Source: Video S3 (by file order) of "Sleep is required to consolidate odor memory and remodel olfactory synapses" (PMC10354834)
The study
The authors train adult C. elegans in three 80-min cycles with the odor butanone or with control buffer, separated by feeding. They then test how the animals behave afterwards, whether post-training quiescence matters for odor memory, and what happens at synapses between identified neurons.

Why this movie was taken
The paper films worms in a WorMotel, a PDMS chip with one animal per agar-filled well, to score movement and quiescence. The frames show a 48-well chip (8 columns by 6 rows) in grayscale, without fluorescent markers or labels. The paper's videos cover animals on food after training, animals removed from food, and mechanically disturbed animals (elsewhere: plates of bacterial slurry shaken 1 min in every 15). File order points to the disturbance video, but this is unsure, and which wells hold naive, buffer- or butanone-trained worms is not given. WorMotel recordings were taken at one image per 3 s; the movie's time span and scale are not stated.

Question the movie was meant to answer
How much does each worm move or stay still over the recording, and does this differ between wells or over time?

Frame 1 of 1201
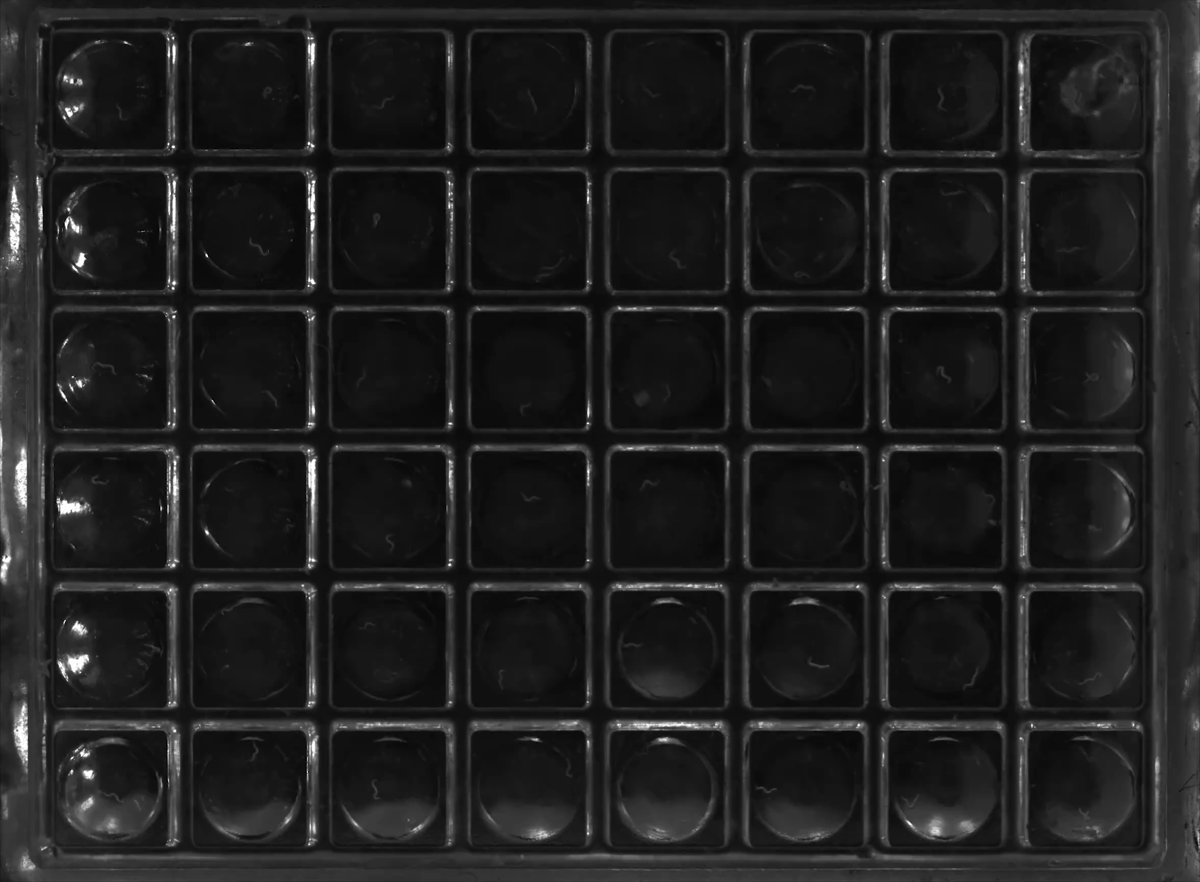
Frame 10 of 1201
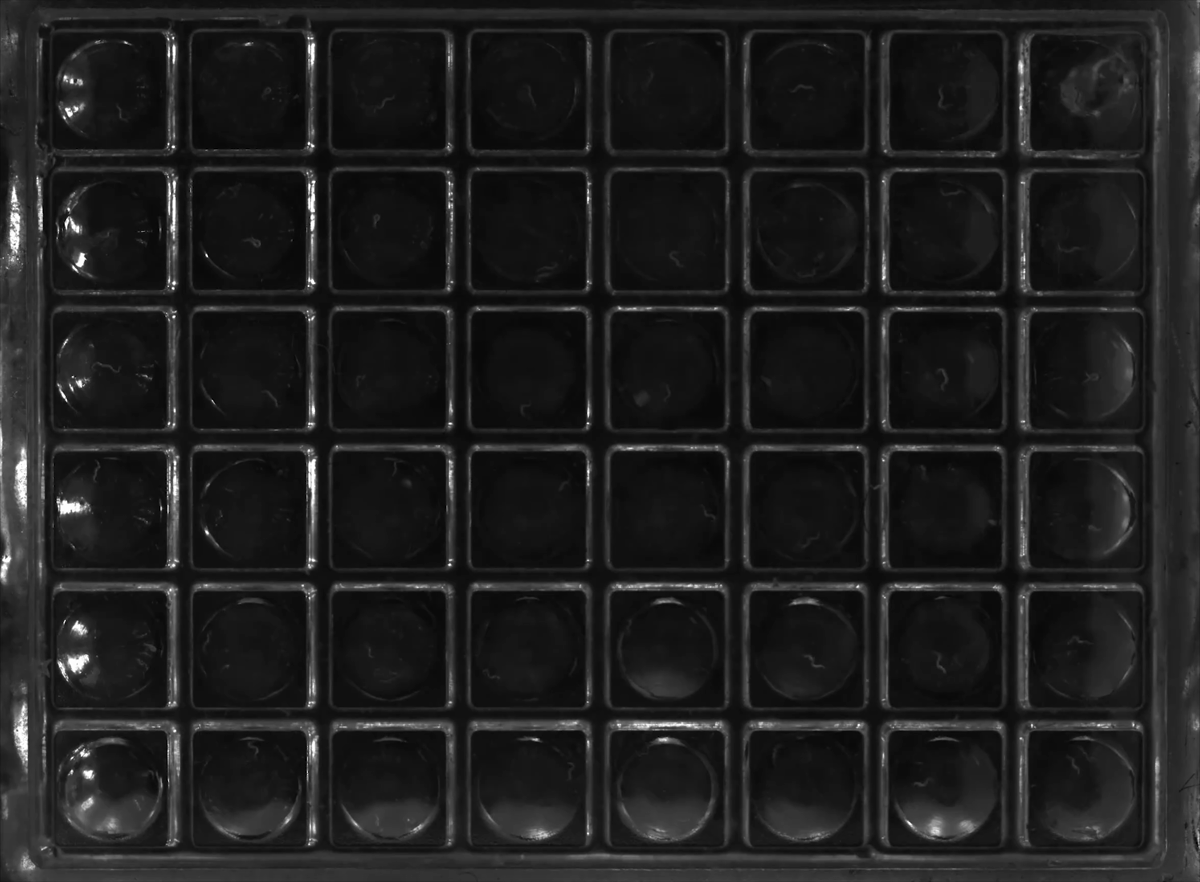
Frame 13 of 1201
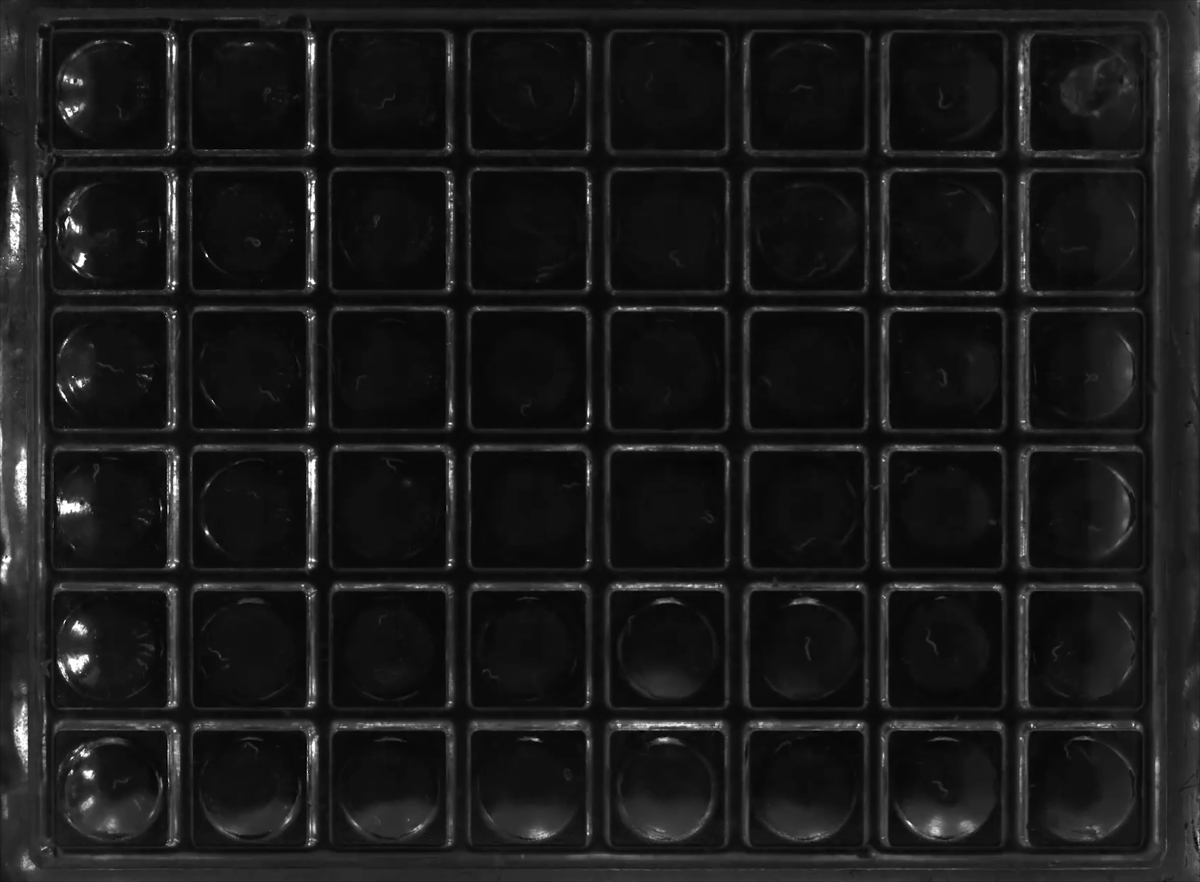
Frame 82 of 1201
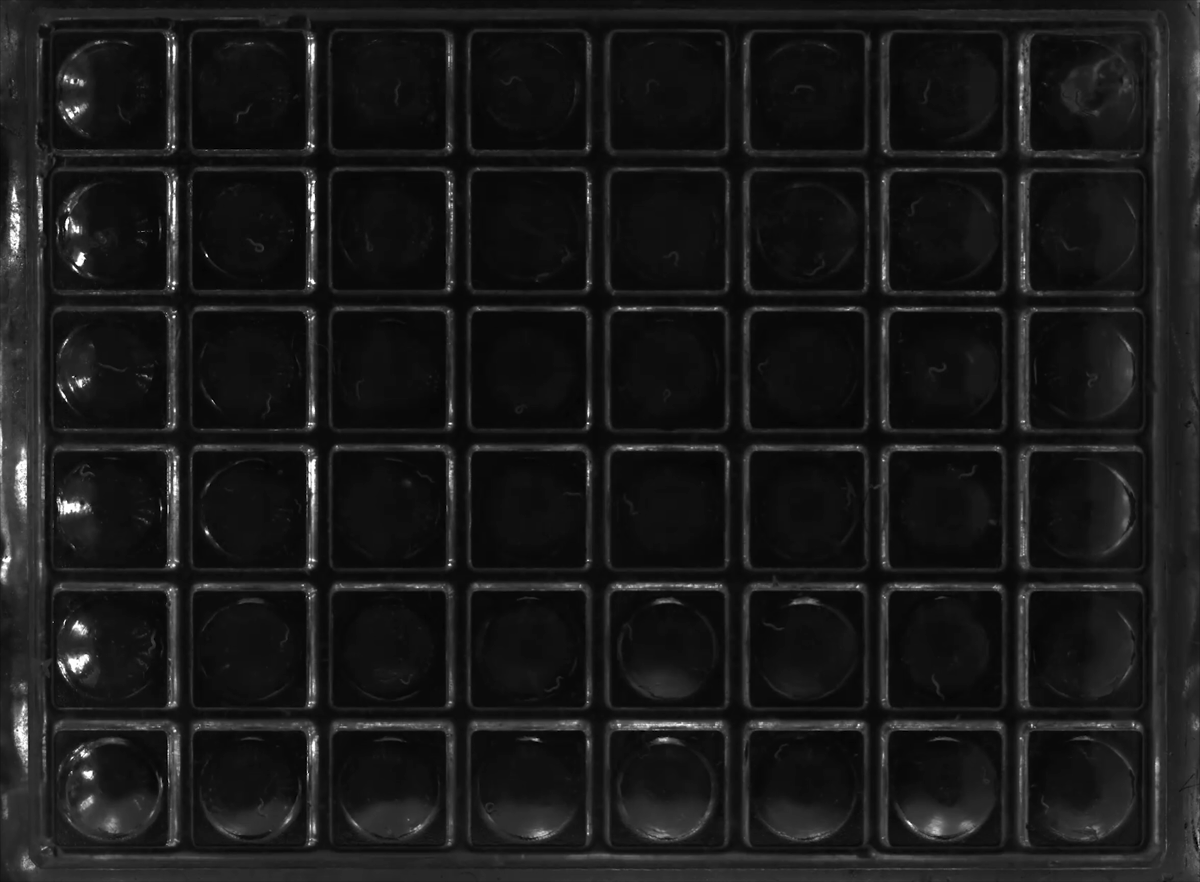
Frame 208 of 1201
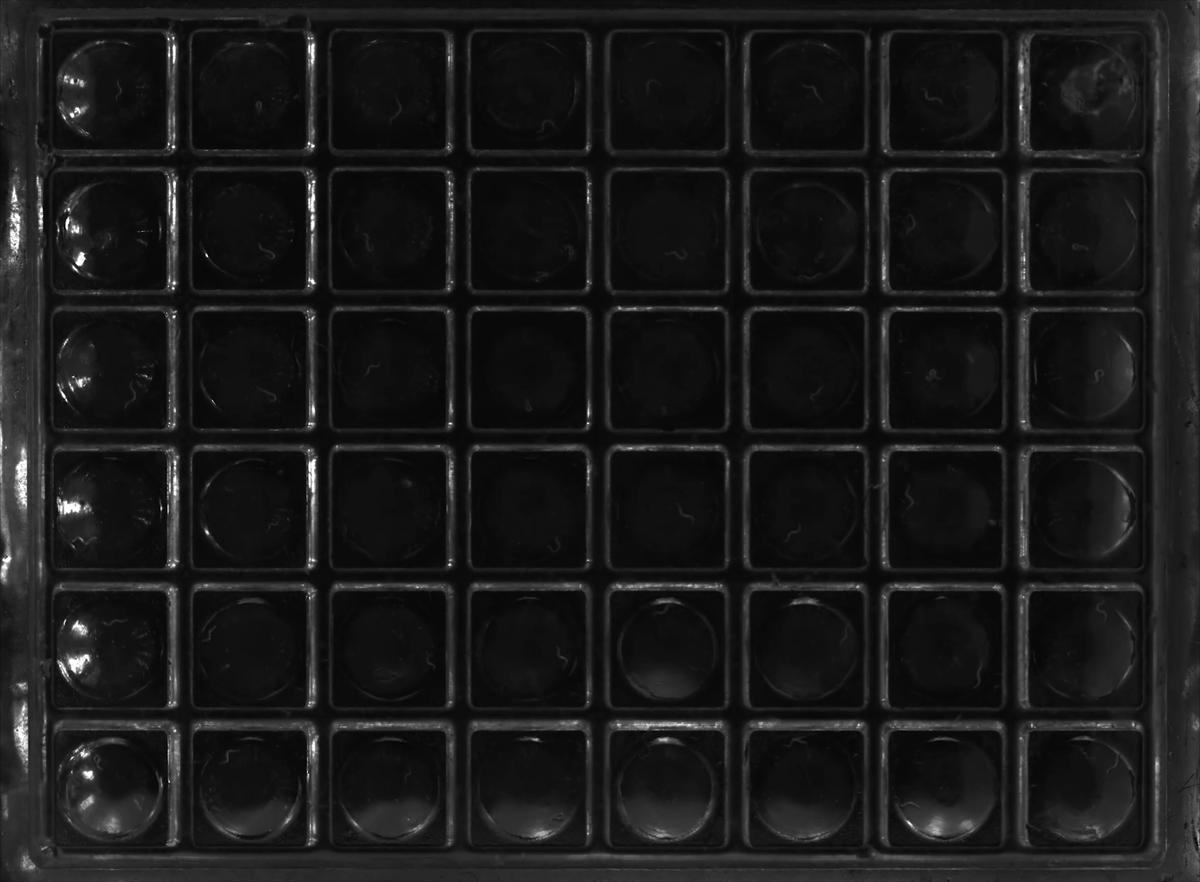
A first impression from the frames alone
Two locomotor states split by chip row from the first frame and last throughout. Identifiable worms in the upper three rows dwell, while nearly all in the lower three roam. The split is present at frame 1 and still there at frame 1201, about an hour at 3 s per frame. Over three frames the notes give about 0.03 mm for a typical upper-row worm and 0.6 to 1.4 mm for a lower-row worm. The background assigns no groups. The fourth row roams although its wells lack the bright domed look of many wells in the two rows below, so agar shape alone explains the split poorly. Food above and no food below is the likeliest cause (inference), since food normally favours dwelling. Training or agar moisture remain possible.

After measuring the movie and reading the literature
Worms without food roam; fed worms dwell
In this 48-well chip, 22 of 24 worms in the lower three rows swept more of their well than any of the 24 in the upper three rows over about an hour, which matches the paper's own comparison of trained worms without and with food.

What cannot be settled comes first: there is no well map, no food swap and no second food/no-food chip, so food as the cause is inferred from the paper and not tested in this movie.

What is seen is strong. The change map shows small patches in rows 1-3 and whole-well or rim tracks in rows 4-6. Counted per well, 22 of 24 lower worms sweep more area than any of 24 upper worms. The two exceptions, row 6 columns 3 and 5, have glare or a faint worm. The typical tracked step is 0.02-0.03 mm above and 0.6-1.1 mm below per three frames, assuming a 4.5 mm well pitch. The tracker fails early because brightness drops; a tracker-free measure shows the split in frames 1-46 (AUC 0.98) and in every sampled window to frame 1201 (0.89-0.98).

The two states are not pure. Total area crossed and near-still time overlap between halves, and row 2 columns 2 and 7 move widely in almost half the windows. Nor is the lower half shown to be steady: swept area falls slightly while tracked step rises.

Row-wise agar or light is a poor rival. Brightness correlates with movement over all wells (rho 0.40) but not positively within either half, and row 4 looks like the upper rows yet roams. MMC5, apparently an all-food chip, has no upper/lower split (p=0.45), although some of its worms roam. Training cannot be tested because its layout is unknown; left and right halves do not differ significantly.

The paper supplies the design. One WorMotel held buffer- and butanone-trained worms, each with or without food. Results state that removal from food makes worms roam and blocked sleep, citing Video S2 and Fig S4F. Fig S4F plots first-hour quiescence of about 9-11 min on food and near zero off food (by eye). MMC6 shows an open plate, the format of the shaking arm, so this file is most likely Video S2. The paper's own citations of S2 conflict.

Food as the control of dwelling and roaming is long known (PMC2762077), and worms are described as more mobile without food (PMC9886303). What remains beyond the source is displacement on one chip, not plotted in the figures I opened but expected. The finding is real, probably correctly interpreted, and already reported.

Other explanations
1. Agar shape, moisture or lighting by row (4%). For: rows 5-6 have brighter domed wells; over all wells brightness correlates with step (rho 0.40, p=0.005). Against: no such positive relation within halves (rho -0.32, p=0.14; -0.16, p=0.46); row 4 resembles the upper rows in brightness but roams; the change is a step between rows 3 and 4; wall noise is low. Moisture was not measurable.
2. Training group or naive status (3%). For: naive worms move more than trained worms on food (Fig 1F,G; Fig S2). Against: buffer and butanone differ little within each food condition in Fig S4F, and naive tracks there overlap trained ones. Left/right halves do not differ significantly here (p 0.09-0.71), but that layout is a guess, so training is not excluded by this movie alone.
3. Imaging artefact (under 1%). Worms are visibly displaced in raw frames.

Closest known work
Nearest: PMC10354834, the source (opened): same experiment and conclusion; it plots quiescence minutes, not displacement. Left as new: only the displacement numbers.
PMC2762077 (opened in passages): roaming and dwelling controlled by food concentration, internal sensing of food being needed to induce dwelling; differs in plates and untrained animals.
PMC9886303 (opened in passages): says worms are more mobile without food; uses the WorMotel; differs in grk-2 mutants and a plate dispersal test off food.
PMC3610905, PMC10752585, PMC5484621 (search openings only): behavioural states, and the WorMotel device.

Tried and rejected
Row-wise noise or vibration (wall regions change little); glare in column 1 (split survives its removal); early tracker values (on glare; replaced by swept area); a left/right training effect (not significant); the shaking-video identity from file order. My earlier wording "no visible decline" is withdrawn: swept area and tracked step disagree.

